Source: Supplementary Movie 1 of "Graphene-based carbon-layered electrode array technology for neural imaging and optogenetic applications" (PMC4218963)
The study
The authors build a flexible electrode array (four graphene layers on Parylene C plastic), designed to be transparent, that lies on the brain surface of rodents. They test it for recording brain signals, for delivering light to the cortex and for imaging the tissue beneath it.

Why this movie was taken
It belongs to the imaging tests in living animals. The caption says Movies 1 and 2 come from different rats. The array lies over somatosensory cortex under a glass cranial window, and the camera looks down through the device. The rat is anaesthetised, with its head held still. Fluorescein-labelled dextran injected into the bloodstream makes the blood vessels fluoresce green under blue (about 470 nm) light. Single panel, filmed with a camcorder through a stereomicroscope. No labels, clock or scale bar are visible in the two frames seen; frame rate, scale and time since implantation are not given. Many frames in the file are repeats.

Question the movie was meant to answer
What can be seen of the vessels and of blood movement when the cortex is viewed through the electrode sites?

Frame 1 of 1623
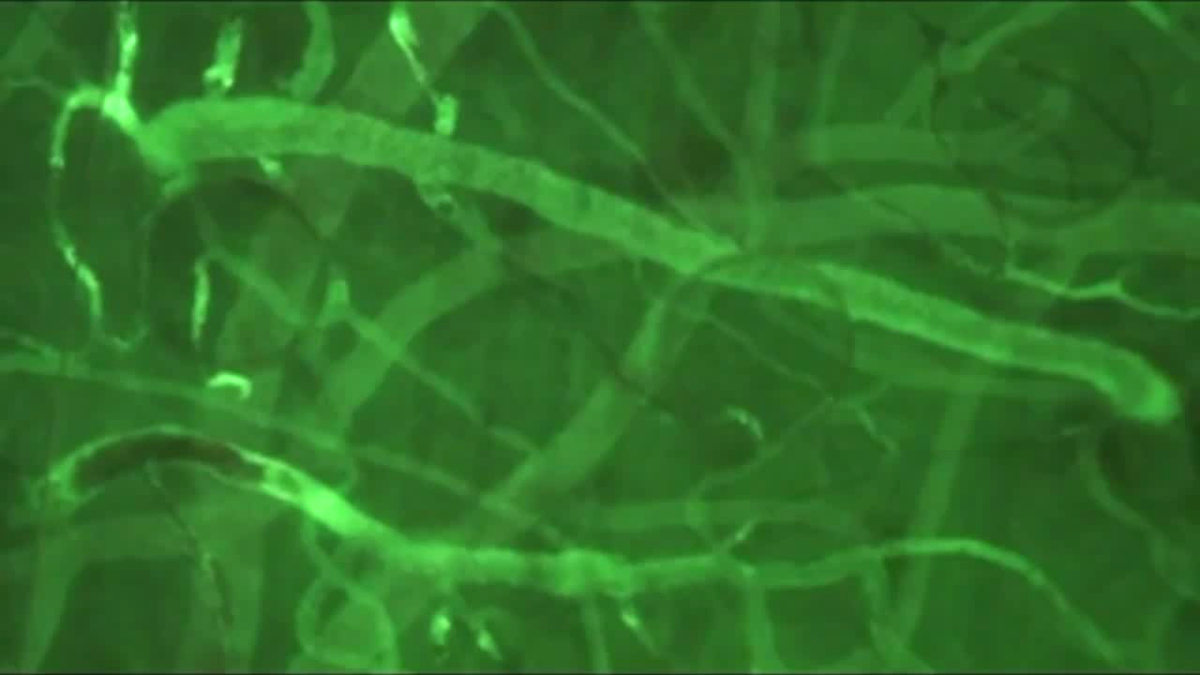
The system is the surface circulation of the living rat somatosensory cortex, seen through the transparent array, whose electrode sites show as faint dark circles. Pial arteries normally spread blood over the cortex and send branches down into it, capillaries exchange oxygen and nutrients, and veins drain back to the surface. Fluorescein-dextran labels plasma, while red cells exclude it and absorb light, so uneven signal inside a vessel reports how cells and plasma are distributed. The movie asks whether that blood can be seen moving beneath the sites.

The vessels are perfused with dye and lie at several depths: sharp, bright vessels cross over broad, dimmer, blurred ones. The long upper vessel has a mottled lumen, as expected of plasma mixed with red cells. The lower vessel is less uniform: at one end a dark core sits inside a thin bright rim, probably packed red cells, or possibly a clot, sheathed in plasma, and it gives way to a bright, plasma-rich stretch. Several fine vessels hold short bright segments, probably plasma gaps between red cells. Such separation suggests slow or intermittent flow in these branches, but one frame cannot show motion. The sharp superficial vessels could belong to the meninges or have grown after implantation; this frame cannot distinguish these.

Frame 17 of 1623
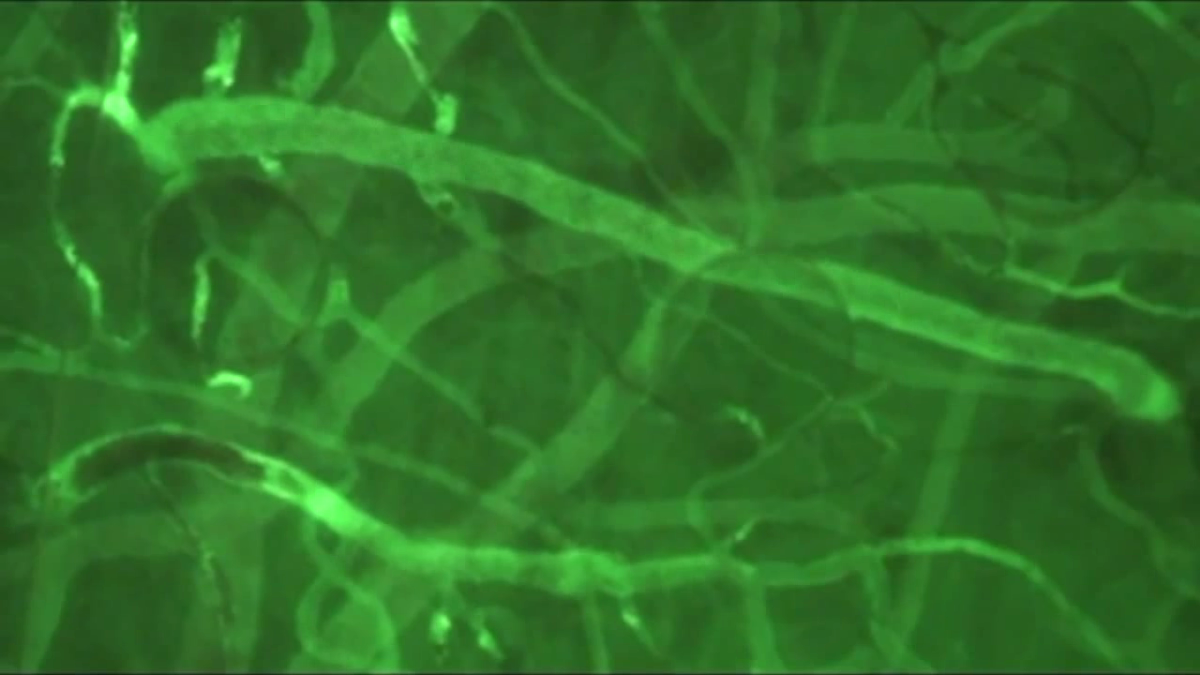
Blood flows along the long upper vessel, from its blunt far end toward its junction with the bright fine branches. Darker groups of red cells and brighter plasma between them slide that way together, by about half the vessel's width, while the walls hold their position and calibre. Red cells exclude the dextran, so this travelling grain reports the blood itself. Compression or flicker would change the grain in place and would not carry it consistently in one direction.

The lower vessel divides into a moving and a still part. Along its mottled stretch the grain travels toward the dark core, again by about half that vessel's own width, but the core and its boundary do not shift. The stretch beside the core is overexposed, so motion there cannot be read. The bright segments in the fine branches do not advance, which favours stalled or very slow blood in them. No vessel visibly dilates, constricts or leaks dye.

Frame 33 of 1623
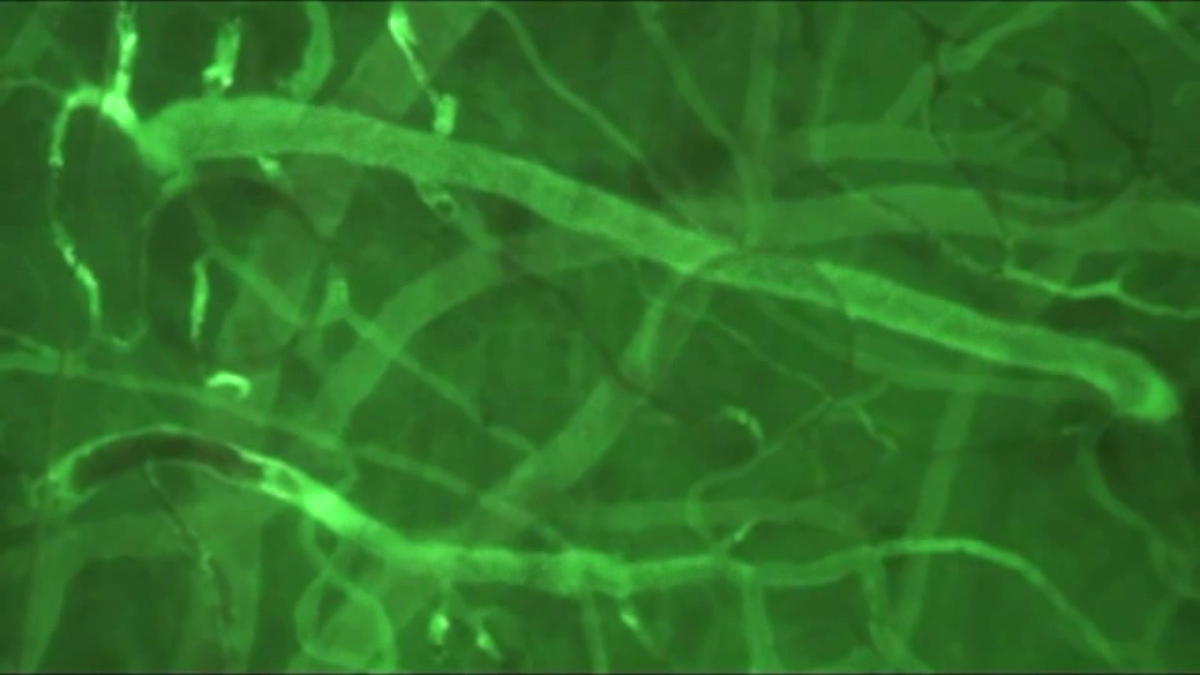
Blood keeps flowing in both large superficial vessels, and the lower one diverts its flow before reaching the dark core. In the long upper vessel the grain moves on toward the bright junction by more than half a vessel width, at constant calibre. In the lower vessel the grain runs toward the core but then turns off into a looping branch beside the overexposed stretch, and some leaves earlier through a short side branch. The core therefore seems to lie beyond the last open outlet, where little pressure difference would be left to move its contents.

The core keeps its boundary, as a clot or packed red cells in a blocked segment would. Around and beneath the nearby electrode site, the bright plasma segments keep their shape and position, so those fine vessels look stalled. The broad, deeper vessels look uniform, but at this blur that says nothing about whether they flow.

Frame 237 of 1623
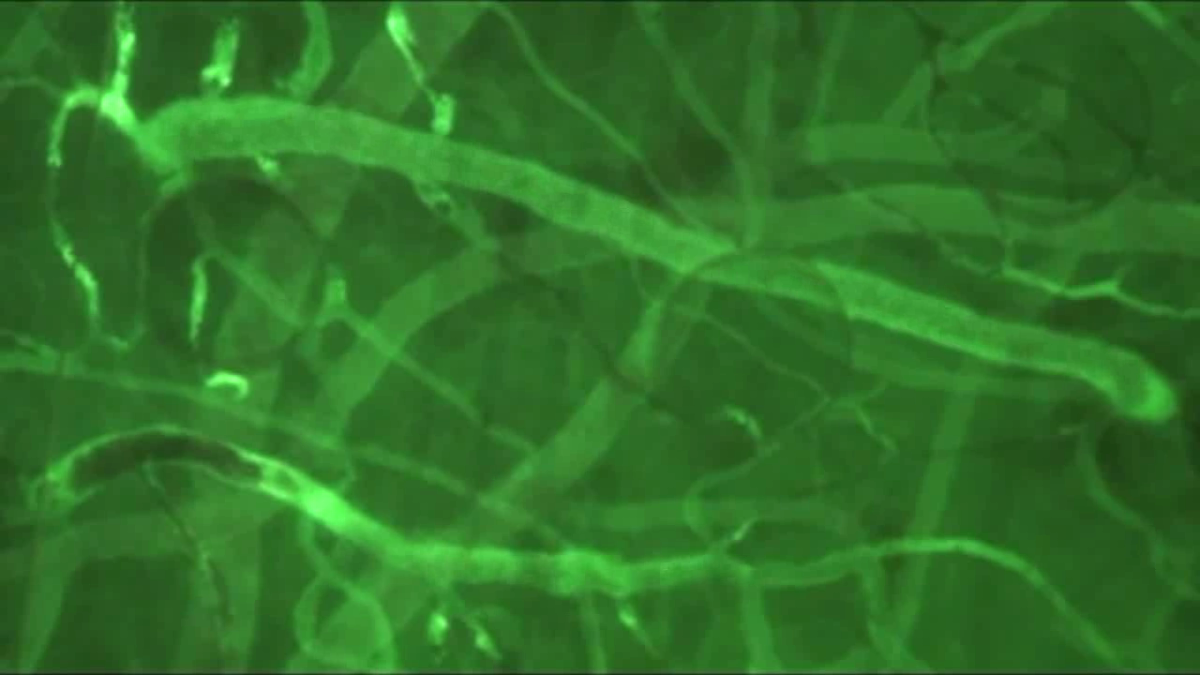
Two streams run side by side in the long upper vessel, and a tributary probably supplies one of them. The brighter strip begins where a side branch joins the vessel and follows that wall downstream to the bright junction. Fluctuations in the branch tend to appear in the strip shortly afterwards. The strip is therefore probably the tributary's blood, richer in plasma and not yet mixed. Its grain moves faster than that along the opposite wall, as slow laminar flow allows. A tributary joining along the flow is venule-like; flow direction has been used to separate venules from arterioles in rat meninges and cortex (PMC3938546).

The upper vessel's blood travels about eight vessel widths over this interval without a change in calibre. The lower vessel also keeps flowing toward its core and out through the loop. The core's boundary and the bright plasma segments have not advanced, so their stasis now looks sustained rather than a brief pause. A clot or packed red cells would fit the core, though dextran cannot tell these apart. No dye leakage appears.

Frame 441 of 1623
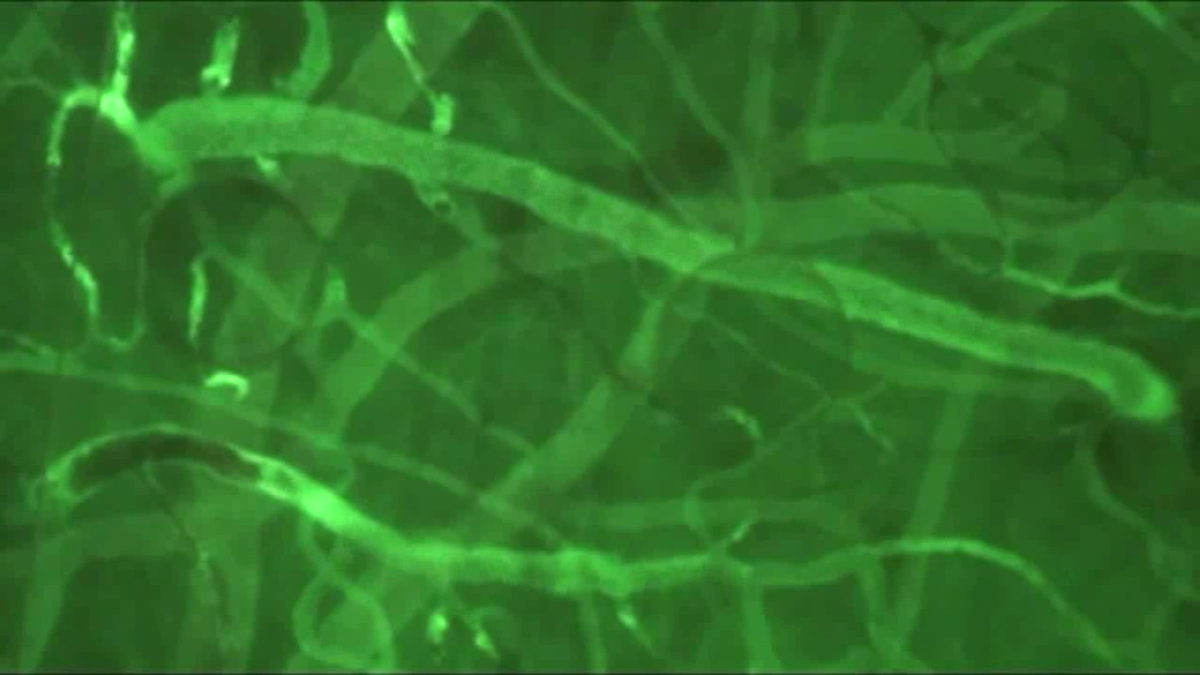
Flow and stasis lie close together: the long upper vessel carries its blood about eight more vessel widths toward the bright junction, while some branches beside it do not move. One short branch on its lower wall holds a dark, rounded body ringed by plasma, which stays in place as the grain passes. The body is probably a lodged clump of red cells or a small clot. Flow past a blocked mouth need not flush a branch, because without an open outlet little pressure drives blood through it.

A hair-thin vessel curving beside the electrode site is not wholly stagnant. Its lower bend gains dextran from about frame 350, while the fixed plasma segments next to it keep their brightness, so plasma is probably creeping in or displacing red cells there. The plasma-rich strip still runs from the tributary to the junction. In the lower vessel, blood continues toward the dark core and leaves through the loop. No vessel visibly changes calibre or leaks dextran.

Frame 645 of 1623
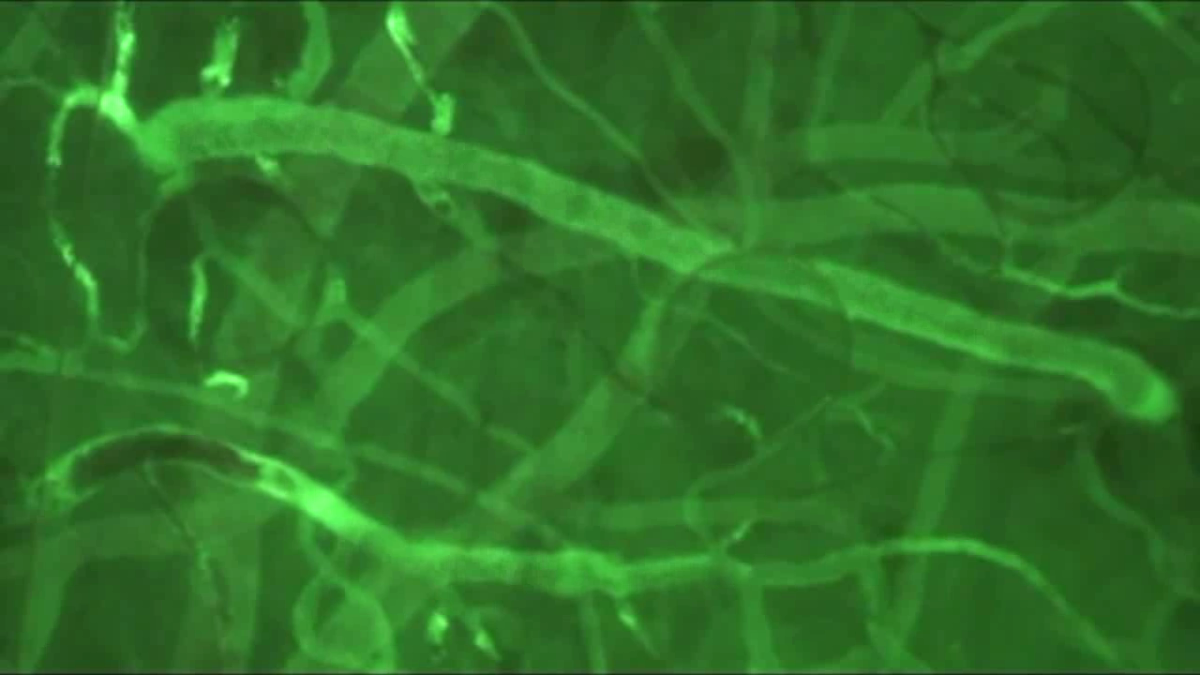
The long upper vessel probably empties into a narrower vessel that runs under the nearby electrode site. Brightness fluctuations reach the end beside the junction and reappear about 15 frames later along this narrow vessel, in the order expected if blood leaves that way. The signal travels several times faster there than in the wide vessel, as it should if the same volume passes through a smaller lumen. The match is moderate, and other outlets may lie out of focus.

The rounded body, the plasma segments around the site and the lower vessel's dark core stay in place. Because the stalled branches contain dextran, plasma must have reached them after the dye was injected, so they probably stalled later or admit plasma very slowly. Their segments outshine moving blood, probably because few red cells displace dye and absorb light. The hair-thin vessel's lower bend remains bright with the plasma it gained. The lower vessel still sends blood into its loop, and no leakage is visible.

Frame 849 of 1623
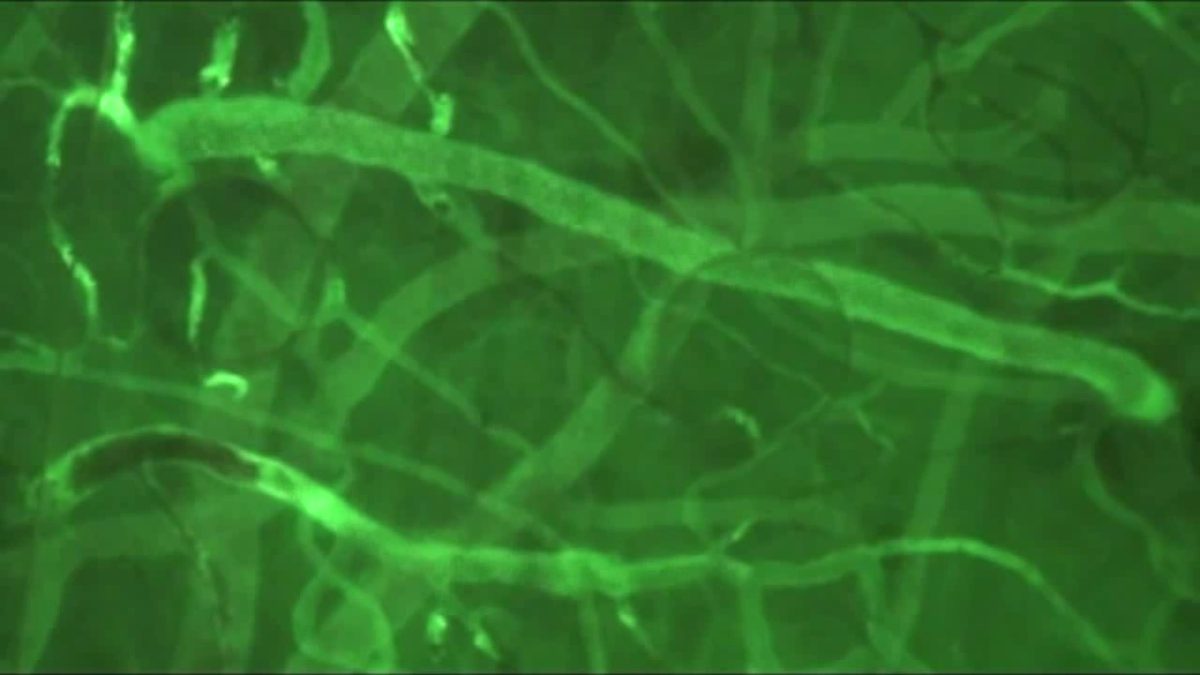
The hair-thin vessel beside the electrode site changes its contents, so slow, intermittent movement reaches a vessel that otherwise looks stalled. Its lower bend loses the dextran it was holding, mostly between about frames 695 and 755, and stays dim to the end of the interval. Red cells probably moved in and displaced the plasma. The bright segments right beside it do not dim, so a change of focus or compression is a poor explanation. A brief shift in the pressure across this small branch could cause it, but nothing in view shows that.

The long upper vessel keeps carrying blood from its blunt end toward the bright junction, by more than seven vessel widths at constant calibre, with the plasma-rich strip on the same wall. The lower vessel still flows toward its core and turns into the loop. The plasma segments, the rounded body and the dark core stay fixed. No leakage is evident.

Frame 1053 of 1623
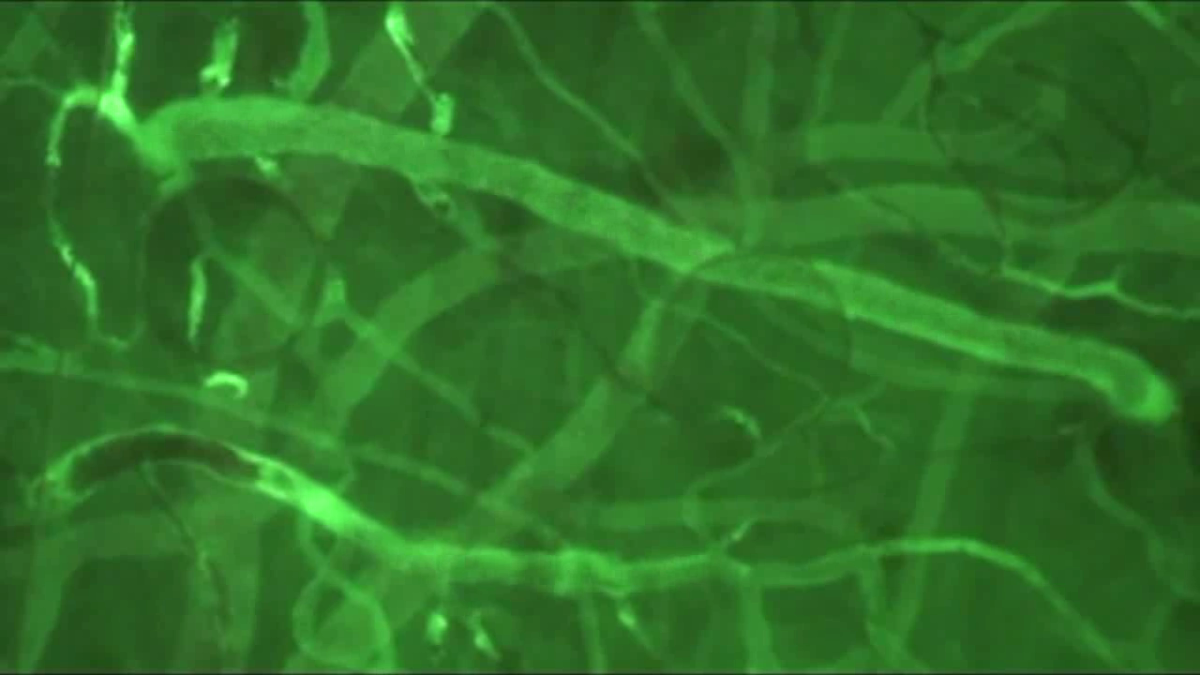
The circulation keeps its divided state, and the hair-thin vessel does not refill with plasma. Its lower bend stays as dim as it became earlier, so the change there was lasting rather than a flicker, and red cells probably still occupy the lumen. The rounded body in the short side branch, the bright plasma segments and the lower vessel's dark core all stay in place, so none of these visibly reopens.

The long upper vessel carries its grain about eight vessel widths toward the bright junction at constant calibre. The plasma-rich strip remains beside darker blood below the tributary. Its persistence fits two streams that do not mix before the junction. The vessel's dimming where it crosses the central site probably reflects light lost in the graphene rather than a change in blood, because the same grain continues on either side. The lower vessel still drains into the loop just short of its static core. No leakage is visible.

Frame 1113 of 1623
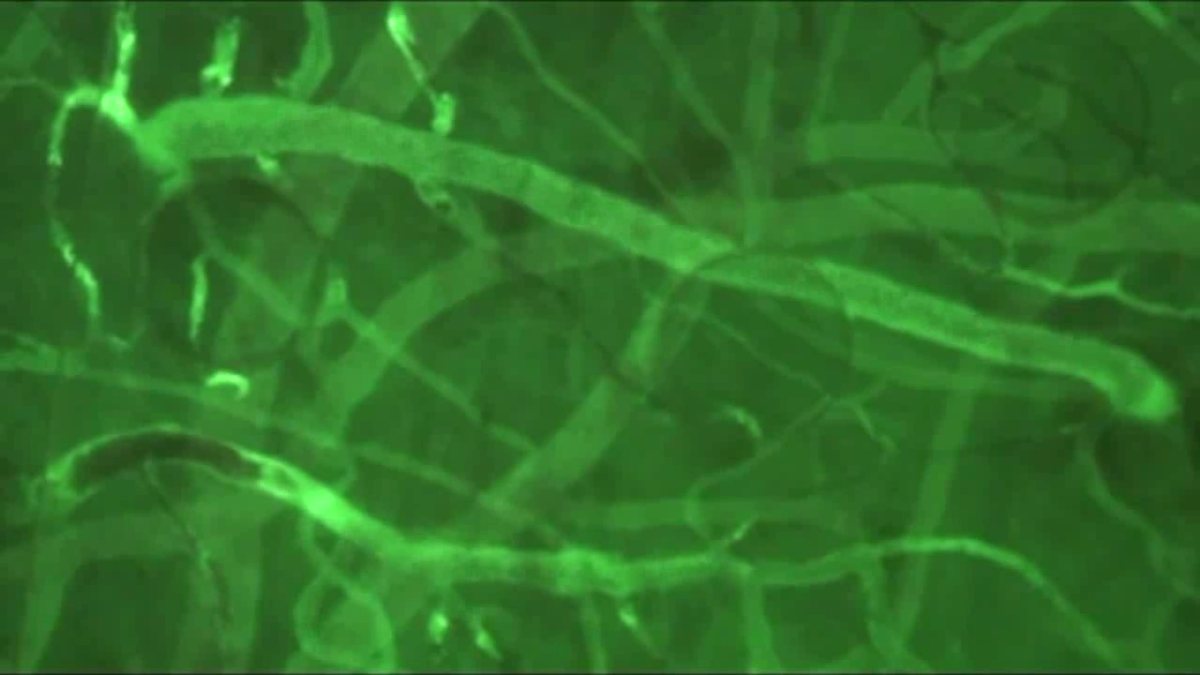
The long upper vessel keeps delivering blood toward the bright junction, and its plasma-rich strip is a maintained flow pattern rather than a passing pocket of plasma. The grain within the strip travels along the wall while the strip itself stays, so new plasma-rich blood must keep replacing what leaves. The side branch at its upstream end is the likely source. An overlapping still vessel would not carry moving grain in step with the branch.

Farther upstream, small darker patches pass along the middle stretch, moving with the rest of the grain by about two vessel widths over the interval. They are probably red cells grouped unevenly in the stream. The lower vessel's blood also moves on toward its core and into the loop.

The plasma segments, the rounded body in the short branch and the lower vessel's dark core stay fixed, so stasis persists there. No vessel changes calibre or visibly leaks dextran.

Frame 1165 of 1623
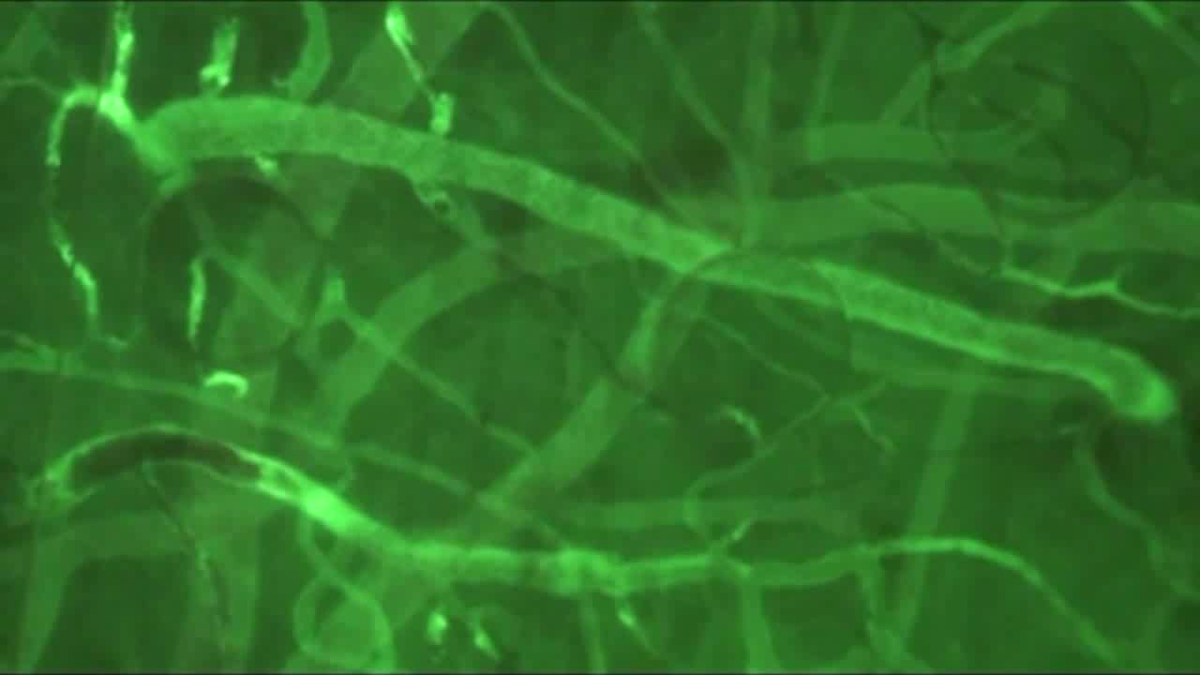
The upper vessel carries its uneven groups of red cells onward and fresh blood takes their place. The grain moves about two vessel widths toward the bright junction, so the dark patches that lay in the middle stretch have been carried downstream and finer grain has followed from the blunt end. This shows that they were groups in the stream rather than cells stuck to the wall. Calibre does not change.

The plasma-rich strip still hugs the wall downstream of the tributary, and fluctuations arriving by that branch pass into it. The far stretch again shows darker blood beside a brighter margin, although a deeper vessel alongside could contribute to that margin. The rounded body in the short side branch looks crisper but has not moved, so this is probably compression rather than a change in the plug. The lower vessel flows into its loop as before, while its core and the isolated plasma segments are unchanged. No dextran leakage is visible.

